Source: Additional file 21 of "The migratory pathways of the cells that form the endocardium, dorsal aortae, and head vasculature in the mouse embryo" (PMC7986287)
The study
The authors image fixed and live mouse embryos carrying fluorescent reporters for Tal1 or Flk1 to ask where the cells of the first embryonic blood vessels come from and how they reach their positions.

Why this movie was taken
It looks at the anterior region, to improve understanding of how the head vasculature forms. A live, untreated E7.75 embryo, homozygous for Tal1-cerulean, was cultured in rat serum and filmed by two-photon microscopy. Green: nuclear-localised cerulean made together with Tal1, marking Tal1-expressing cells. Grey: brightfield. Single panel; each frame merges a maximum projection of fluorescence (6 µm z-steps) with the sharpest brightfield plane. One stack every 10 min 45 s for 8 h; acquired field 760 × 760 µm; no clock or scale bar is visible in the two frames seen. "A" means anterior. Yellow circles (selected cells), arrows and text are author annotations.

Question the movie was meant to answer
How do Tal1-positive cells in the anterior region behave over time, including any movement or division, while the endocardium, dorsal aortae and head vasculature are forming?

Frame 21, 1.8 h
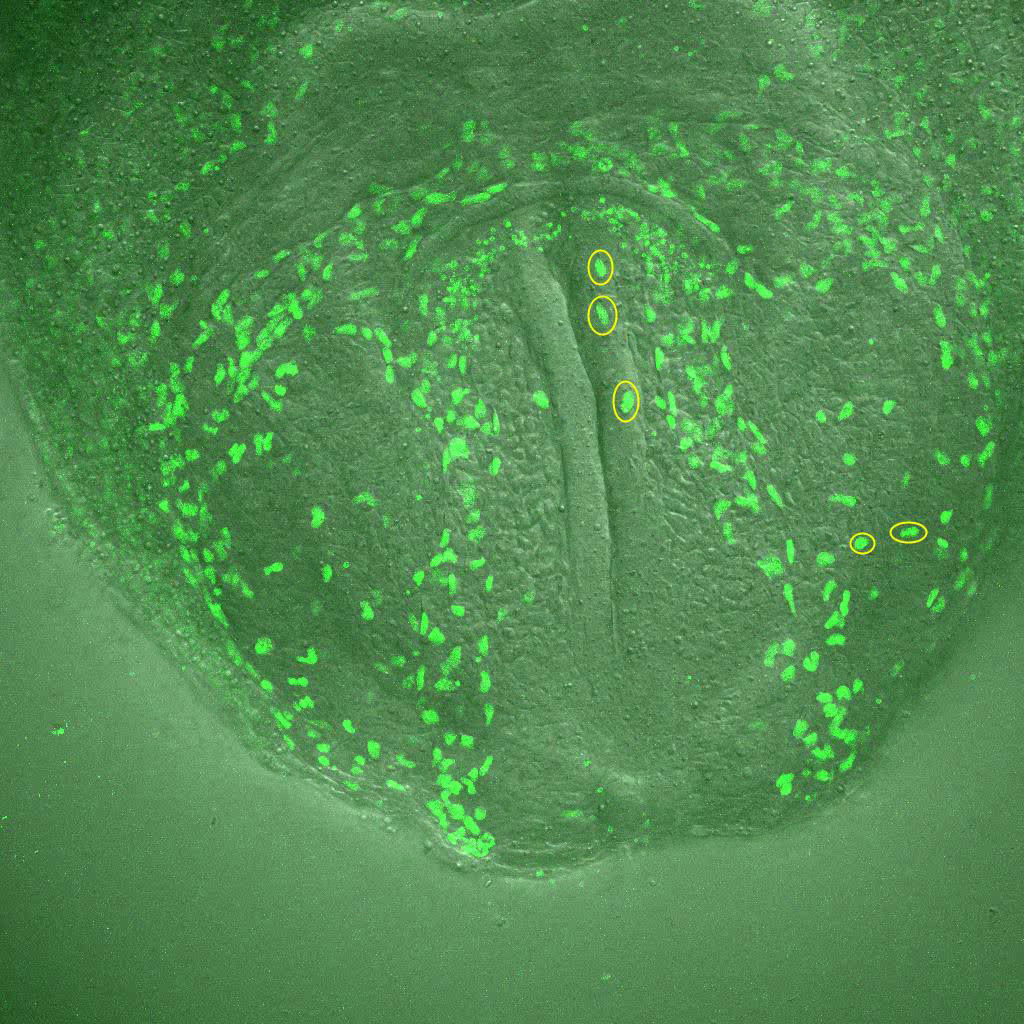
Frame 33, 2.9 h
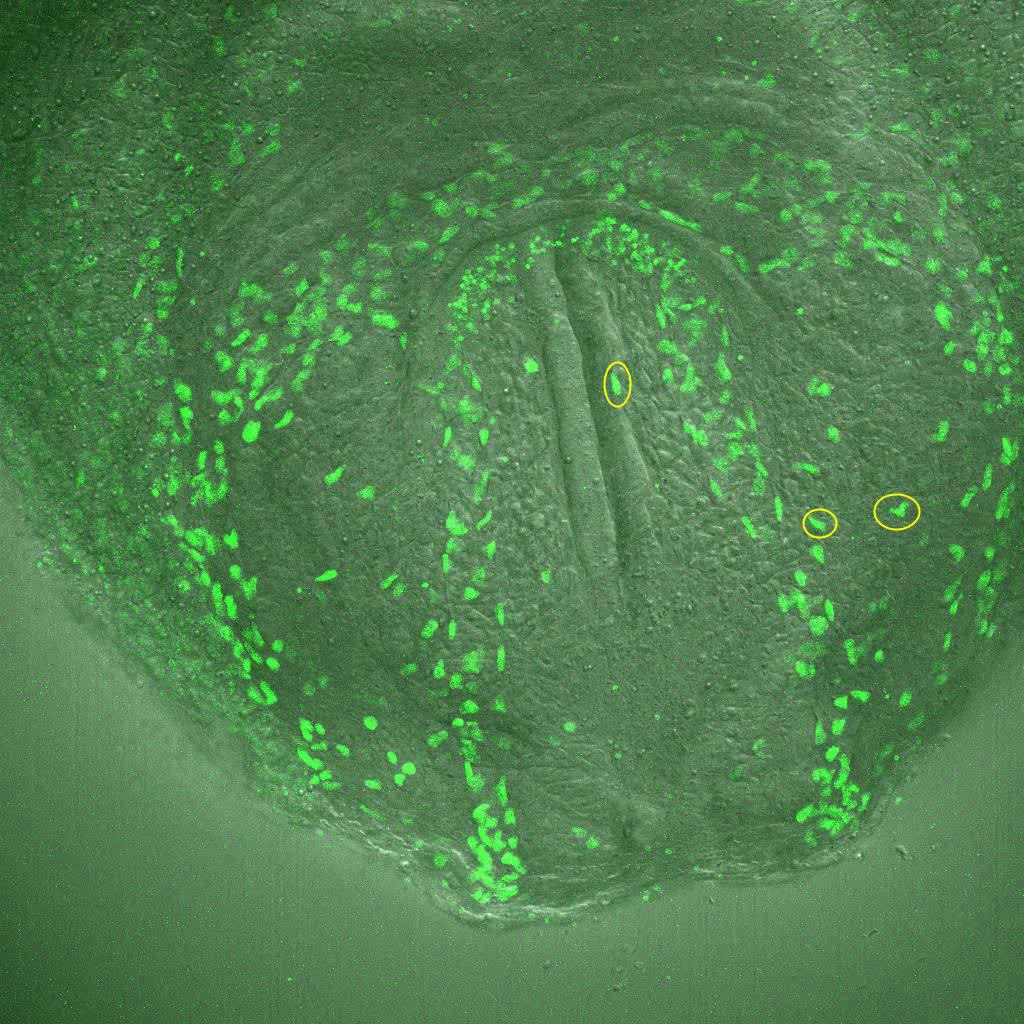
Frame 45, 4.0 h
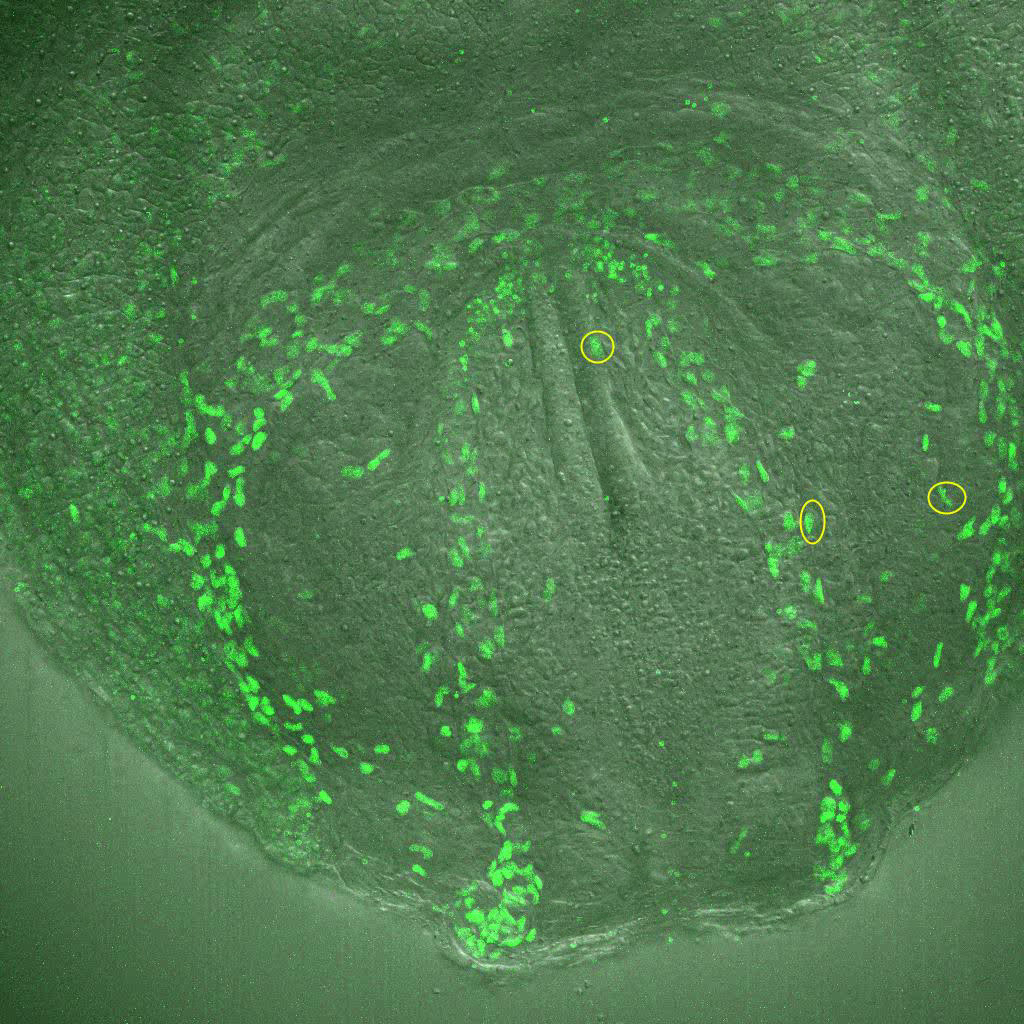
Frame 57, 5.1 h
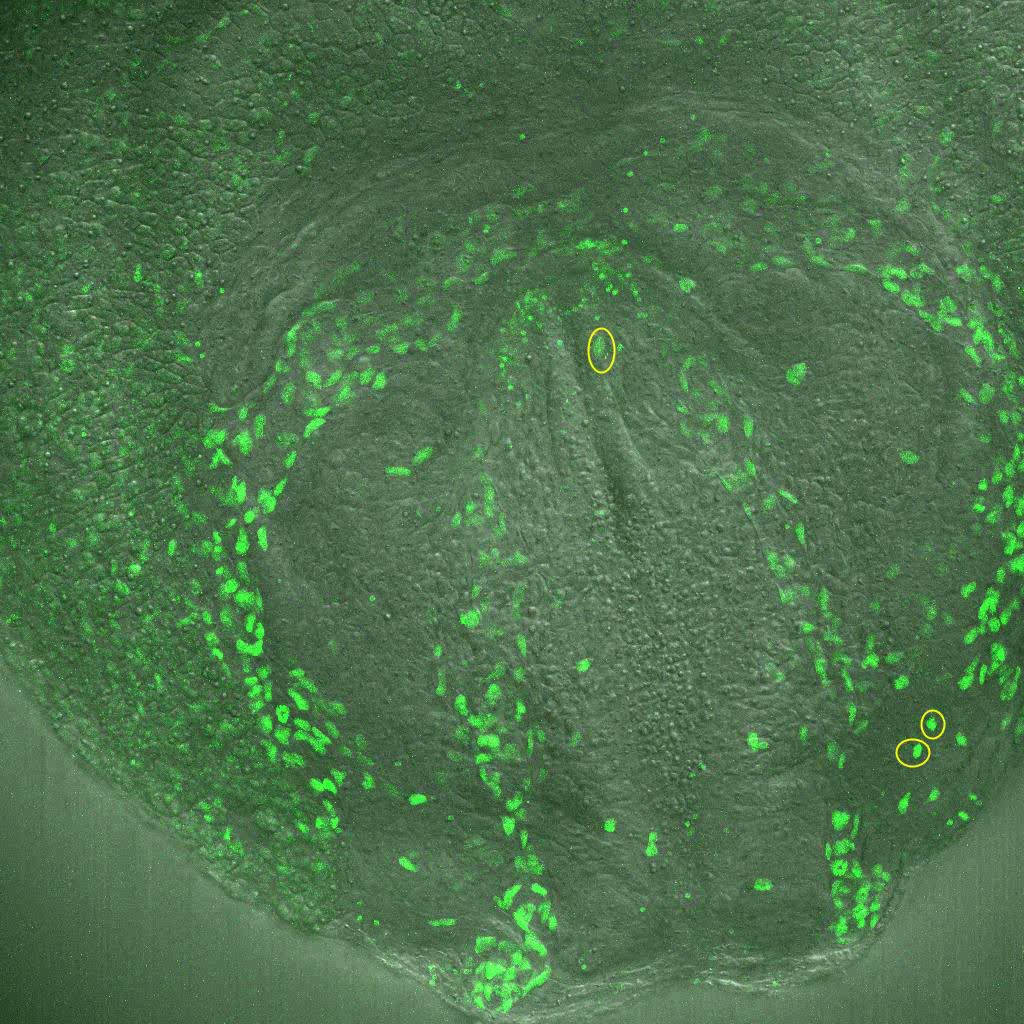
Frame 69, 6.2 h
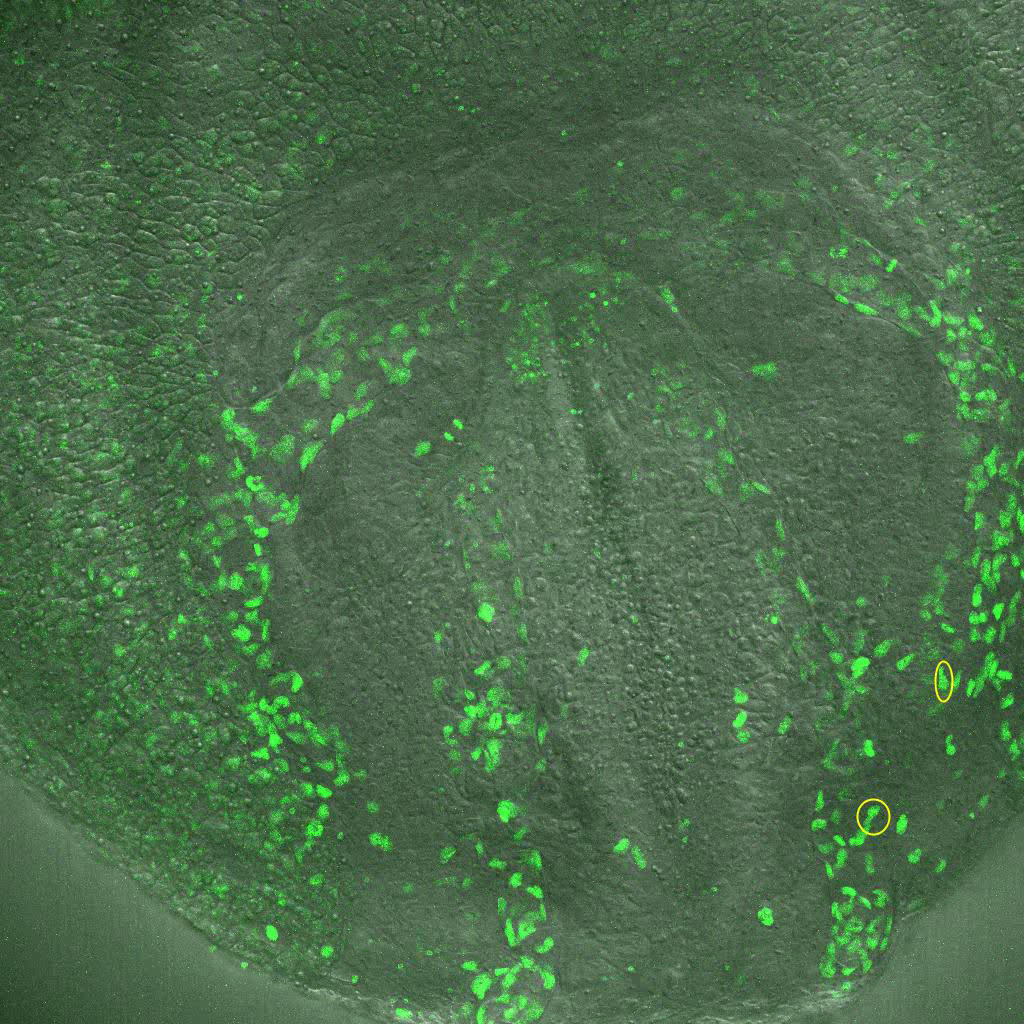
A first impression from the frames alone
Both tracked divisions between the bands send one daughter to the inner band and one to the outer band. The frames show two separate progenitors dividing outside any band. In each pair, one nucleus ends in line with the inner band (probable dorsal aorta) and the other abuts the outer band (probable lateral limb of the endocardial crescent). From established knowledge, angioblasts migrate and assemble in place, but a mother cell between two vessel fields that supplies both would imply late allocation, set by position. Two pairs may match by chance, and the authors chose which cells to circle.

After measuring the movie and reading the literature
Dividing gap cells feed two vessels; authors' finding
In one mouse embryo, two of the three divisions that could be followed between the future aorta and the future heart lining send their daughters to opposite sides, as the authors report; these are the two the authors circled for splitting, and the third, uncircled, appears to send both daughters to the heart side.

What cannot be tested comes first. The movie is a maximum projection without fate markers, so depth, vessel identity and commitment are out of reach, and no complete count of unselected divisions is possible. The one unselected division that could be followed goes against the idea that sisters regularly split.

The first endothelial cells of the mouse embryo build the dorsal aortae near the midline and, further out, the endocardial crescent with its venous poles. Scattered Tal1-positive cells lie between them. On one side of this embryo, two circled cells divide there, at about 1.3-1.4 h and about 4.8 h. The sisters start 26-30 µm apart and end 126 and 149 µm apart, one in line with the inner band and one at the outer band. Each stack is shown twice, giving 45 time points 10.75 min apart, close enough to follow these sparse nuclei.

Is the tissue simply stretching? With nuclei masked, brightfield texture around the pairs ends only 18-46 µm and 23-29 µm apart. An unmasked version gave 51 and 127 µm, but it was following the nuclei themselves. The masked result favours active migration, provided that the brightfield plane represents the layer the cells move in.

The paper states the finding in full: two dividing cells in this region whose daughters join different structures, "showing that the cells are plastic at this stage". Fig. 4 a2-a4 displays the first pair, and the caption says that circles mark divisions with one daughter going to each vessel. The cells were circled because they split.

A third, uncircled nucleus on the same side divides at about 3.8 h. Its upper daughter joins the outer band by about 5 h; the lower waits in the gap until the outer edge reaches it at about 7 h. So the count is 2 of 3 split, and 0 of 1 among uncircled cells. A left-side figure could not be followed. In Additional file 18 the one tracked division sends both daughters to the yolk sac.

The best reading is that sisters of a gap cell can go to either vessel, but need not. That position decides is an inference, and migration to different places does not by itself prove that the mother was uncommitted. The nearest opened paper besides the source describes bipotent progenitors at earlier stages. The finding belongs to the source paper; only one probable exception is added, so interest is low.

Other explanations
1. Author selection. The caption says circled divisions are those with one daughter to each vessel, so 2 of 2 is not a frequency; the uncircled case (0 of 1) agrees. About 90% that this explains 'both tracked divisions'; it does not refute the two events. 
2. Projection overlap: a daughter above or below its band. The dimming outer sister of pair 1 allows it. About 20-25% for at least one circled pair; untestable here. 
3. Passive tissue spreading. Masked texture shows little separation; the unmasked version suggested more but tracked the nuclei themselves. About 10% as main cause, with the caveat that brightfield may show another layer. 
4. Asymmetric, fate-determining division: no marker; sisters look alike at birth. About 10%, untested. 
5. Wrong sister or tracking error: about 5%; sparse nuclei with clear mitotic figures.

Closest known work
PMC7986287 (source paper, opened): same two divisions, same destinations, same inference of plasticity. Left over: only the uncircled third division and the texture comparison. 
PMC12170898 (opened, passages): light-sheet lineage trees from gastrulation; bipotent progenitors such as endocardial-extraembryonic (n = 3) and one giving endothelial-like progeny to embryonic and extraembryonic mesoderm. Earlier stage; no aorta-endocardium sister pair in the passages read. 
PMC5400512 (opened, passages): Nkx2.5-lineage angioblasts contribute to endocardium and dorsal aorta as a population, not clonally. 
PMC4709258 and PMC9810727: titles and openings only.

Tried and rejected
Nucleus detection with lateral density profile: too few nuclei per bin to fix band edges. Automatic tracking of the third pair: fails once the sisters near other nuclei. Unmasked texture tracking: contaminated by the tracked nuclei, replaced by a masked version; a known synthetic shift was recovered by the unmasked code. My earlier remark that gap neighbours keep their places had not been measured and is replaced by a check. Census by eye of the right gap: one clear uncircled division; early frames are crowded and saturated, and a few two-lobed nuclei stayed unresolved, so it is not exhaustive. Left side: one division-like figure at frames 49-55 whose parts touch again, not counted. Random-assignment test not done: three divisions, two of them pre-selected.

